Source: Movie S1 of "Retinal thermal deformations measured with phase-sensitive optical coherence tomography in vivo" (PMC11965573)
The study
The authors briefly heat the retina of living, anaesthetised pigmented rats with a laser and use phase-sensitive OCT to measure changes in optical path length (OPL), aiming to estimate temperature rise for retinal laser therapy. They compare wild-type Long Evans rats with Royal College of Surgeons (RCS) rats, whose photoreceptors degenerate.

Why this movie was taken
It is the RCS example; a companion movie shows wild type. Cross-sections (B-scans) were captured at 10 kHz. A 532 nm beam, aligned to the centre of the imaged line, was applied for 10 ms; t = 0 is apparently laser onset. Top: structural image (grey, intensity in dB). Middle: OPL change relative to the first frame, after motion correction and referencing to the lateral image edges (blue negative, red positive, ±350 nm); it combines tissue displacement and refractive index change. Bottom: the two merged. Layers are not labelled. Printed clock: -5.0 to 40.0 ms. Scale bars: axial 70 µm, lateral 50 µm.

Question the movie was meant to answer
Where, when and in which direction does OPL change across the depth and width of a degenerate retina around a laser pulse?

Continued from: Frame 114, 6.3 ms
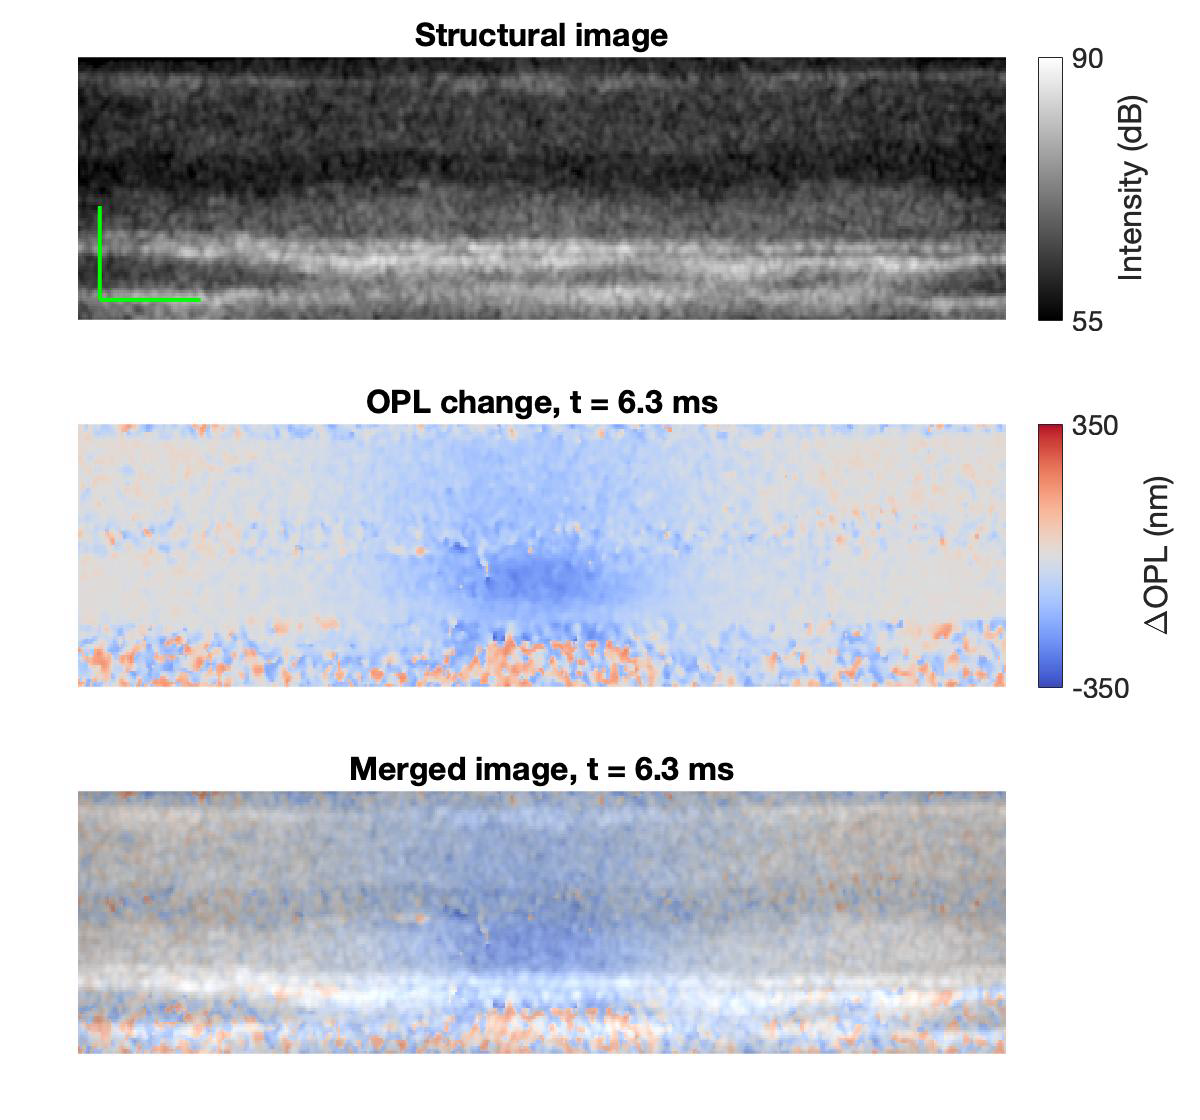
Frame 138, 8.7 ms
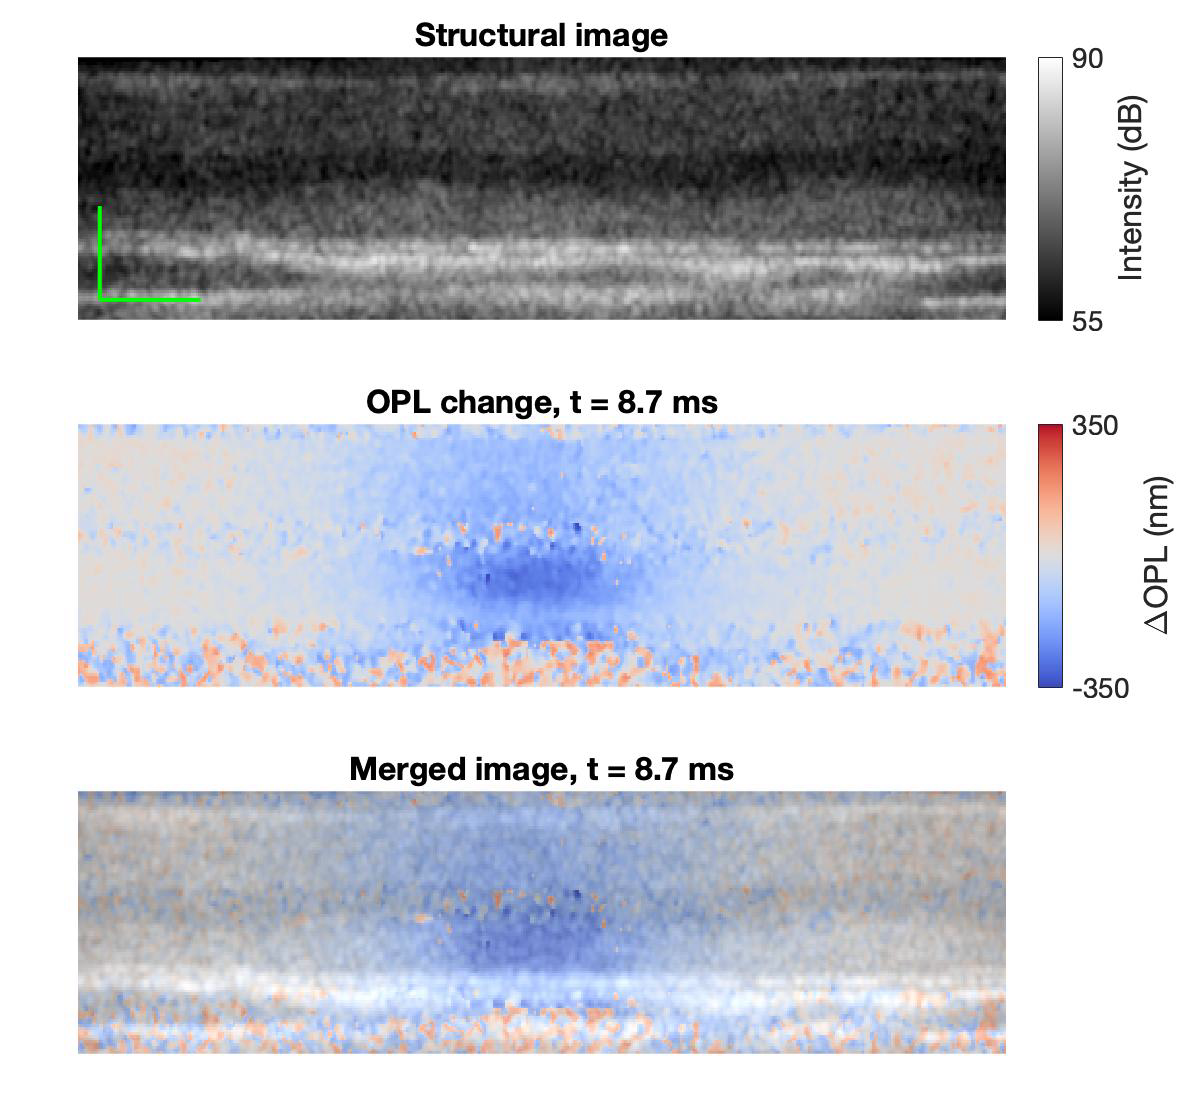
The pigmented layer is still heating, and the degenerate retina is still being driven inward just before the 10 ms pulse should end. The debris zone's negative OPL shift has deepened to about 270 nm on the axis, still strongest midway. It now grows about half as fast as early in the pulse (some 20 against 40 nm per millisecond), probably because more of the absorbed heat now escapes into surrounding tissue. The inner plexiform layer has followed more weakly, to about 150-165 nm, over a wider area. Heat has now diffused about 70 µm, reaching roughly that layer's outer edge, so index loss may begin to add there.

More positive pixels have appeared over the beam in the inner nuclear layer, some beside very negative ones. Between two inward-moving layers, this is probably phase error in weakly scattering tissue.

The sub-RPE positive patch has not strengthened with continued heating and still abuts a strongly negative fringe at the pigmented bands' outer edge. That abrupt step fits phase wrapping, so the patch gives neither a direction nor a size for choroidal movement.

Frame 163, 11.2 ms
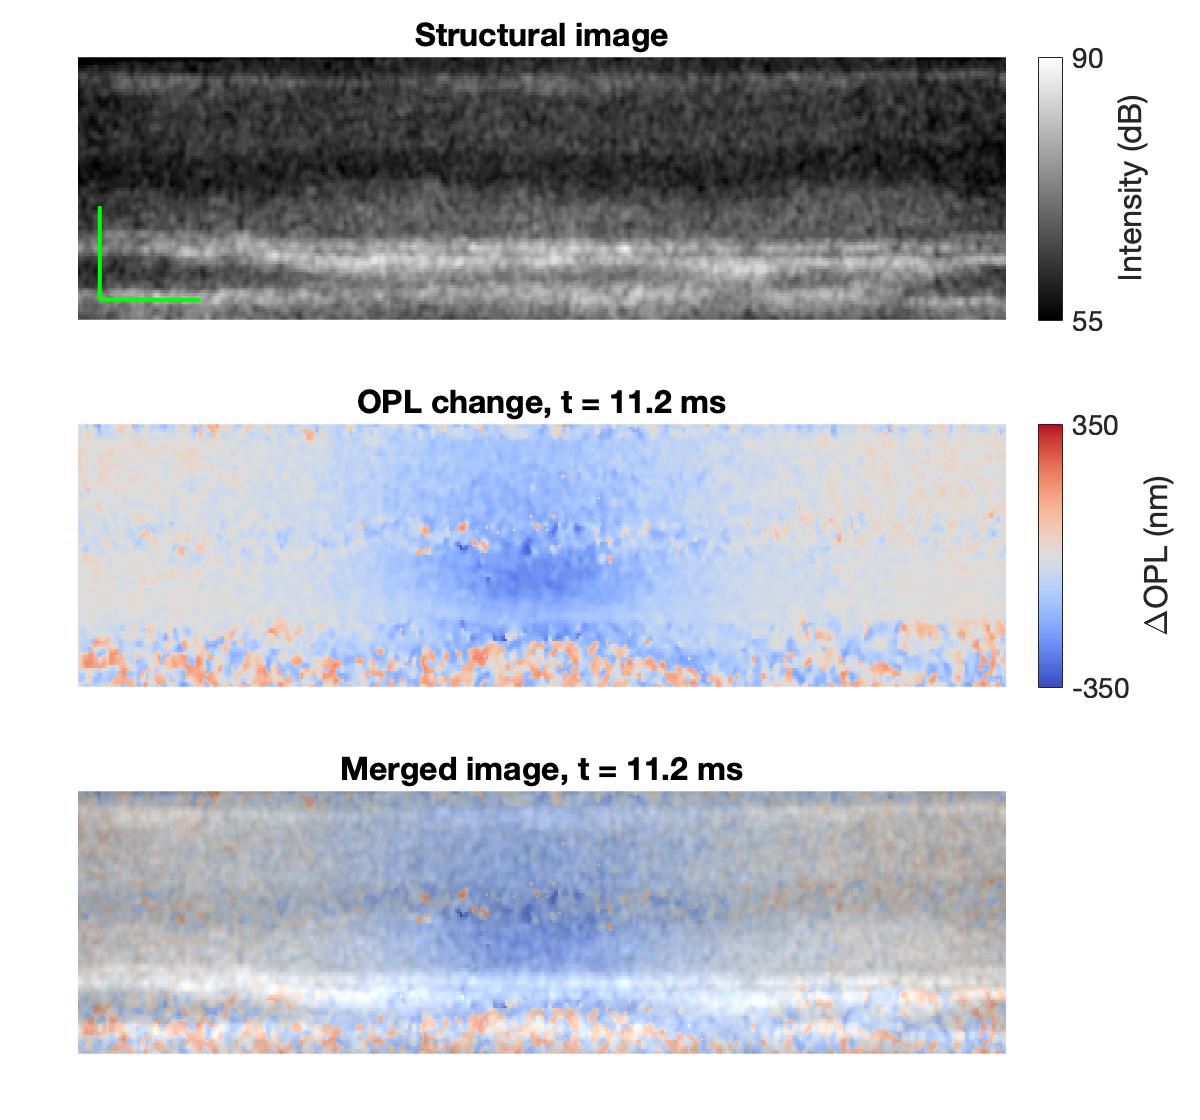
The laser has switched off, and the degenerate retina is already starting to relax. The debris zone's negative OPL shift kept deepening until about 10 ms, to about 290 nm on the axis, then turned over within roughly 0.3 ms and has eased to about 235 nm. That prompt reversal ties the shift to ongoing absorption, probably in melanin. With no new heat, the hottest pigmented tissue cools into its surroundings, so local expansion and index loss both shrink. The inner pigmented band has eased in step, from about 180 to 150 nm. Recovery is only partial, because the heat is spreading rather than vanishing.

The inner plexiform layer has recovered least: its outer part keeps about 95% of its peak shift, against about 80% in the debris zone, narrowing the difference between them. Heat has now diffused about 80 µm, so index loss from late-arriving warmth may be offsetting the weakening push there.

The sub-RPE positive patch has not faded alongside the debris zone. It probably still holds wrapped phase, so its slower course cannot be read as slow choroidal movement.

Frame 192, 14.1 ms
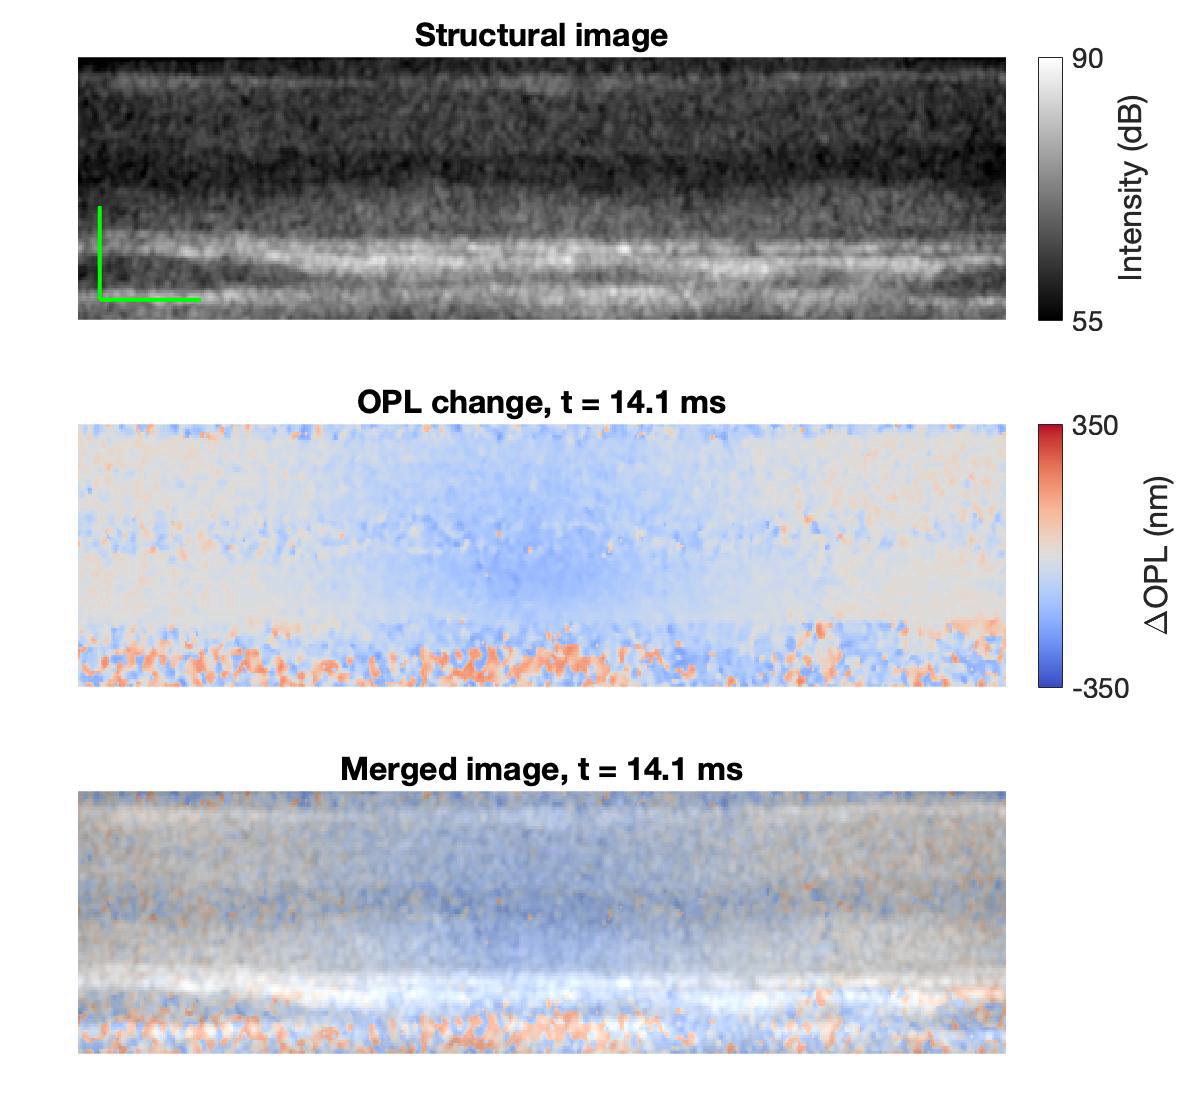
The degenerate retina is relaxing smoothly as heat leaves the pigmented layer and spreads into surrounding tissue. On the beam axis, the debris zone's negative OPL shift has eased from about 235 to 140 nm. The drop was faster early in this interval and slower later, as expected when the steepest temperature gradients flatten first. Its footprint has also begun to widen, from about 120 to 145 µm at half its depth, which fits heat and strain spreading sideways. The inner plexiform layer, barely changed at the last note, has now started to recover too, but by less, so the two layers almost merge into one broad, weak column. Heat has diffused about 90 µm, so the local push is probably fading while mild warming, and its index loss, becomes more evenly shared across depth.

The positive pixels in the inner nuclear layer have largely disappeared as the shift shrank, supporting phase error rather than reversed motion. The sub-RPE positive patch outlasts much of the debris zone's recovery, especially deeper in the choroid. It still gives no trustworthy sign, because phase that has wrapped or scrambled need not unwind in step with the tissue. The layers show no structural change.

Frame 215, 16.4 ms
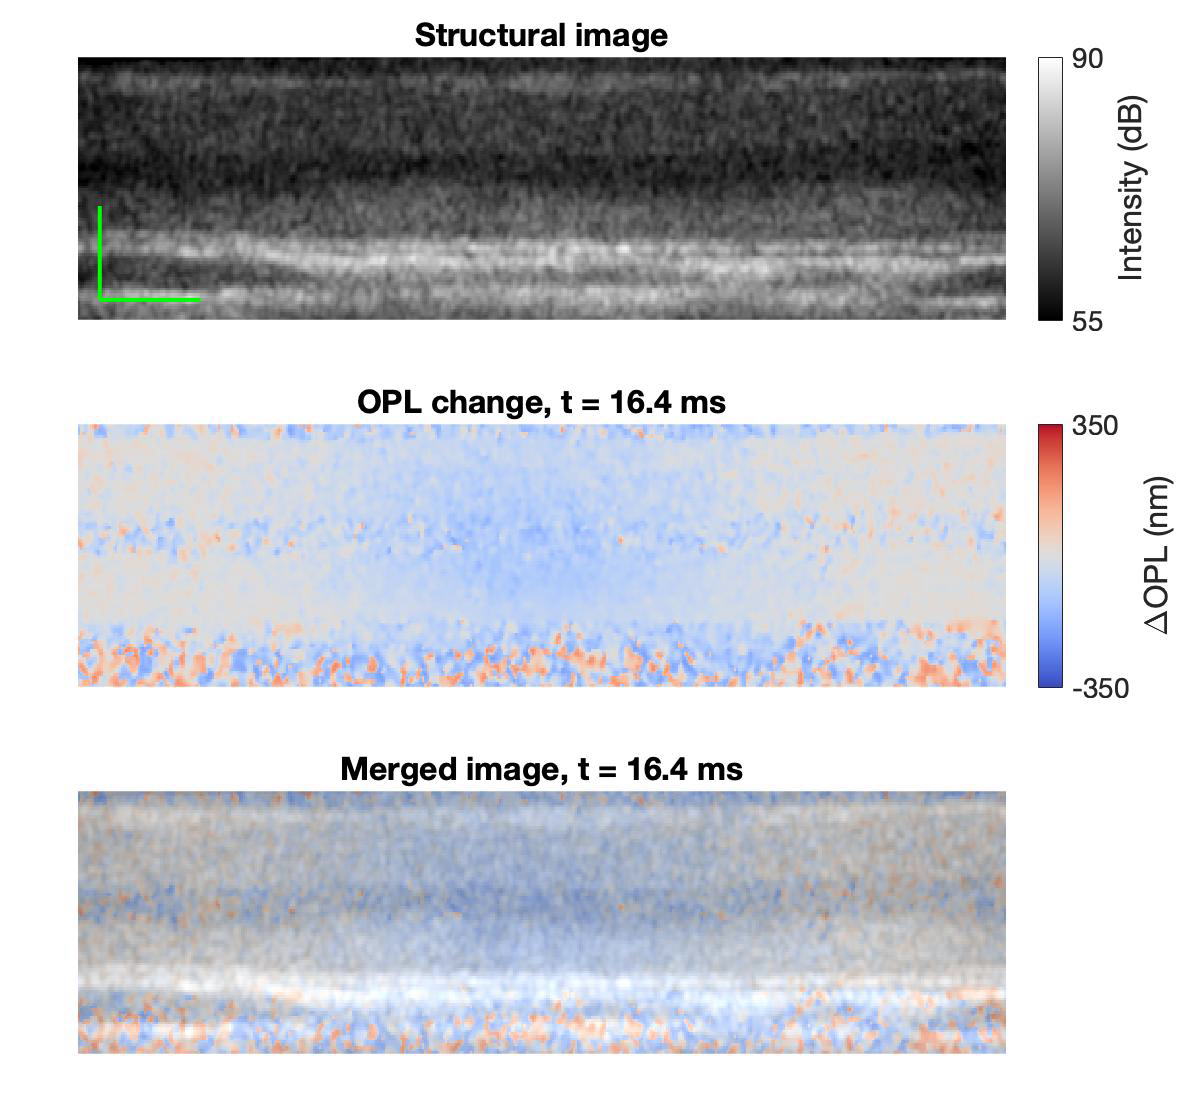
The degenerate retina keeps relaxing, more slowly now, as its remaining heat spreads down ever shallower temperature gradients. The debris zone's negative OPL shift on the beam axis has eased smoothly from about 140 to 100 nm, while the outer part of the inner plexiform layer has recovered less, to about 85-90 nm. The two now form one faint, nearly even column.

The strongest shift still sits midway through the debris zone, but the peak has almost flattened: the inner pigmented band retains about 70-80 nm. The column has widened further, to about 155 µm in the debris zone and 190 µm in the inner plexiform layer. Heat has diffused about 95 µm, so thermal expansion is probably now spread through a thicker and wider slab. Index loss alone should still peak deepest, so some inward displacement probably remains.

The sub-RPE positive patch has mostly broken into mixed-sign speckle. Just beneath the pigmented bands, phase under the beam is again fairly consistent and mildly negative, like the retina above. That return fits phase wrapping that undid itself as the shift shrank, rather than outward movement.

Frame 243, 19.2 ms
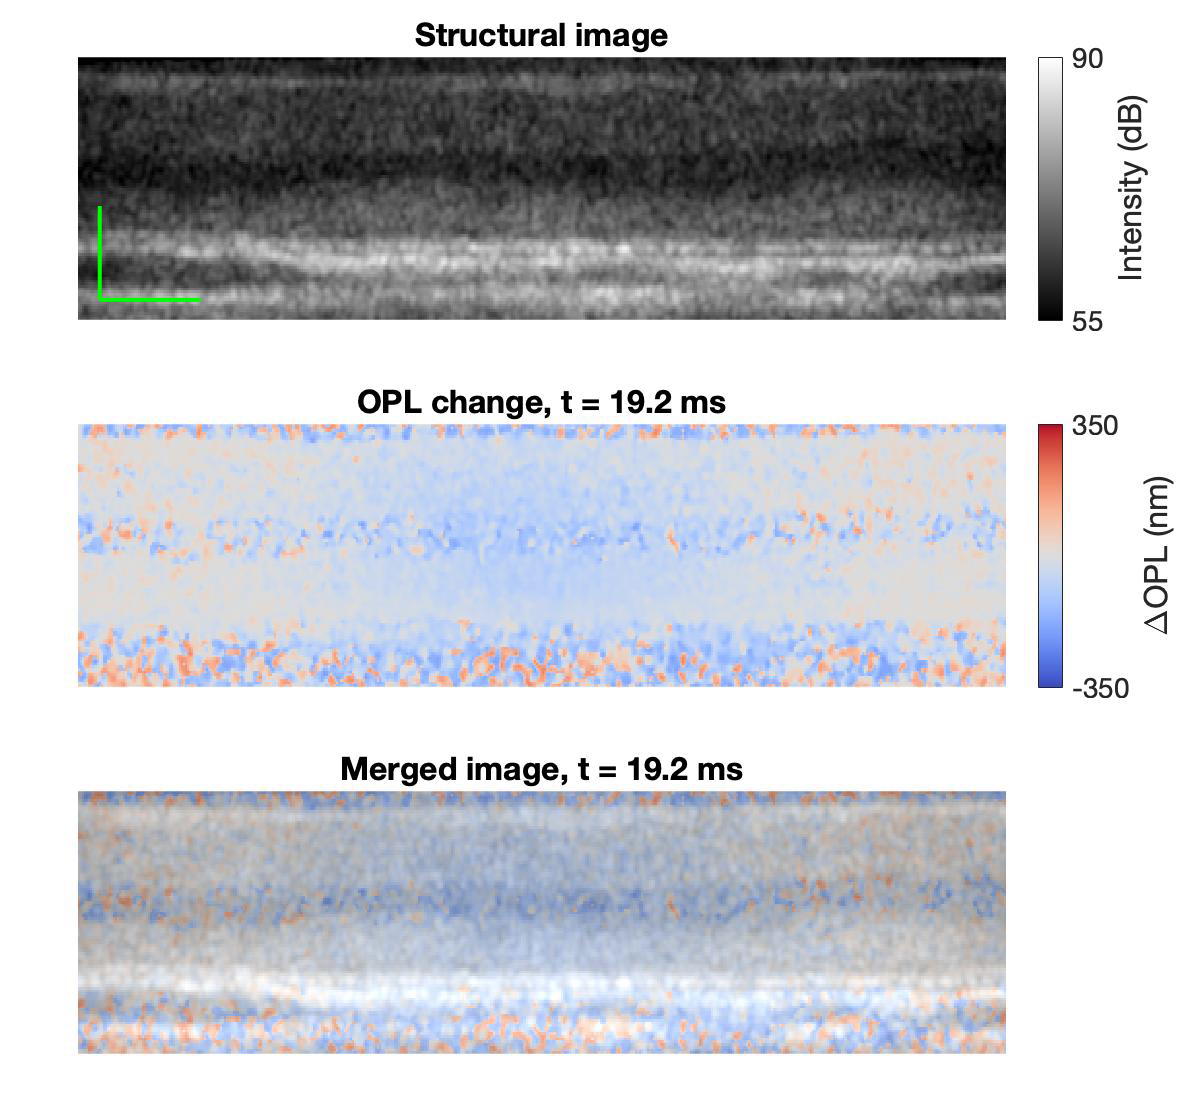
The degenerate retina is still relaxing, but only slowly, because its remaining heat is spreading down shallow gradients, sideways as well as in depth. On the beam axis, the debris zone's negative OPL shift has eased gradually from about 100 to 75 nm, and its footprint has broadened to about 170 µm. The outer inner plexiform layer, at about 80 nm, now equals or slightly exceeds it. The shift is smaller toward the vitreous (about 50 nm) and in the inner pigmented band (about 45-55 nm).

Heat has diffused roughly 105 µm, most of the retina's thickness, so mild warming is probably shared by nearly all layers. Index loss across them should leave the deepest tissue most negative, yet the pigmented band has recovered further than the neural layers above it. The tissue between them is therefore still optically thicker than at baseline, which suggests that a warmed, expanded slab persists there.

The inner nuclear layer's mixed-sign speckle is more conspicuous across the width, probably from phase errors in weakly scattering tissue.

Just beneath the RPE, positive speckle is no commoner under the beam than on the flanks. A looser excess persists deeper in the choroid, where phase is too scrambled to interpret.

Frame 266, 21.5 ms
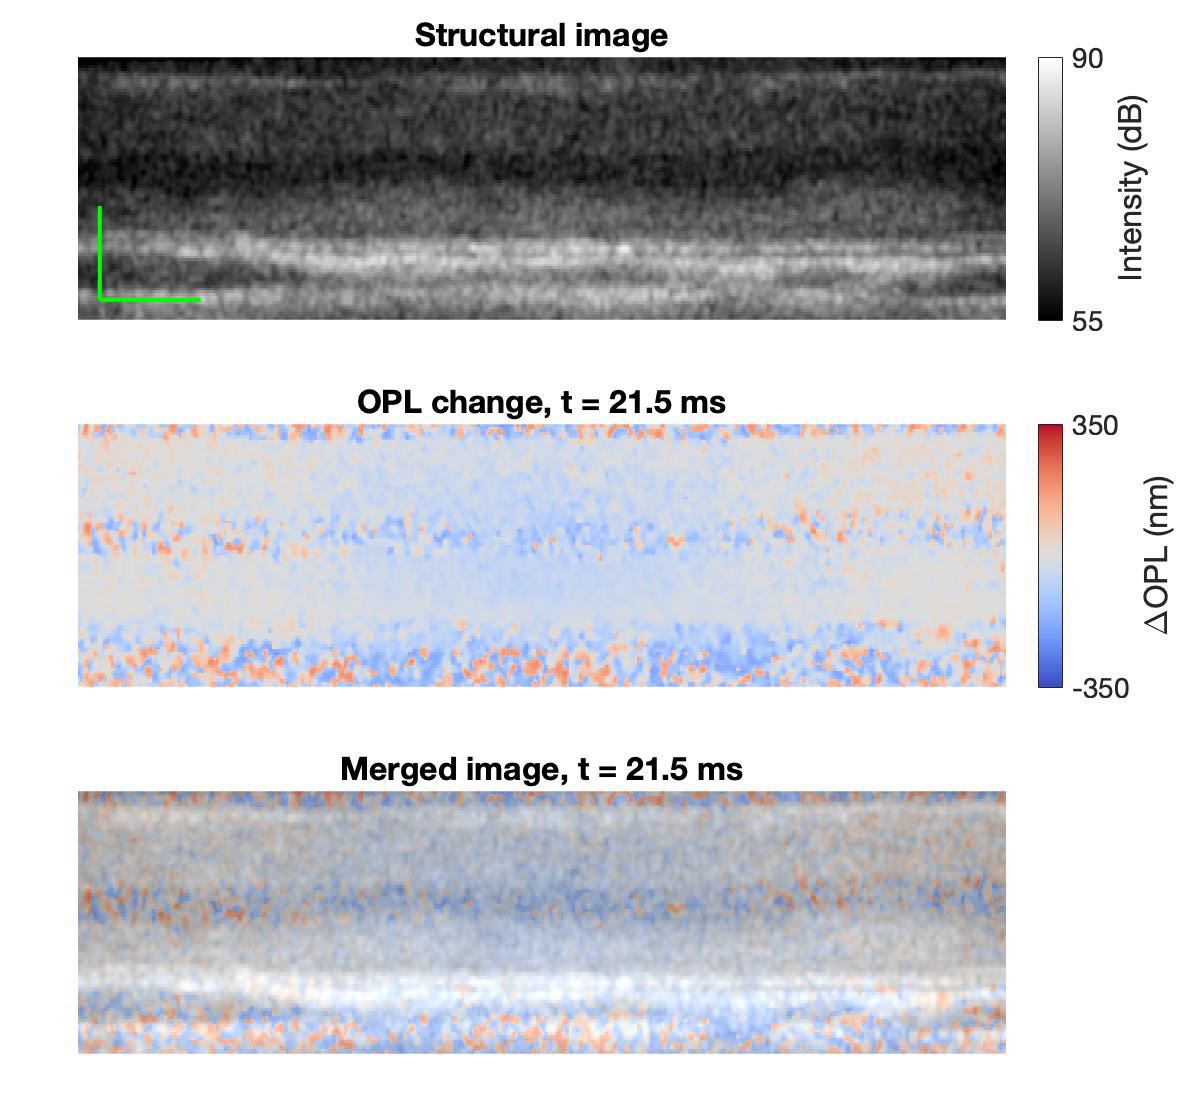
The degenerate retina is still drifting back toward baseline as its remaining heat thins out, by only about 5-7 nm per millisecond. On the beam axis, the debris zone's negative OPL shift has eased from about 75 to 55-60 nm. It remains part of a weak, broad column, now strongest in the outer part of the inner plexiform layer at about 70 nm, while the inner pigmented band has eased to about 25-40 nm. The retina is thus recovering from its pigmented side first, probably because that tissue was hottest and loses its push soonest. This long tail after a rapid first drop is what diffusion from a buried heat source predicts. It gives no sign of a lasting deformation so far, although only full return would exclude one. Because OPL is referenced to the lateral edges, any warming or motion shared across the whole width would not show.

The inner nuclear layer's flanks now carry more positive speckle while tissue under the beam stays mostly negative, so a small local response probably persists there.

Deep choroidal speckle is still somewhat more positive on the axis and fluctuates without following the retina's decline, so it remains unresolved. The layers show no structural change.

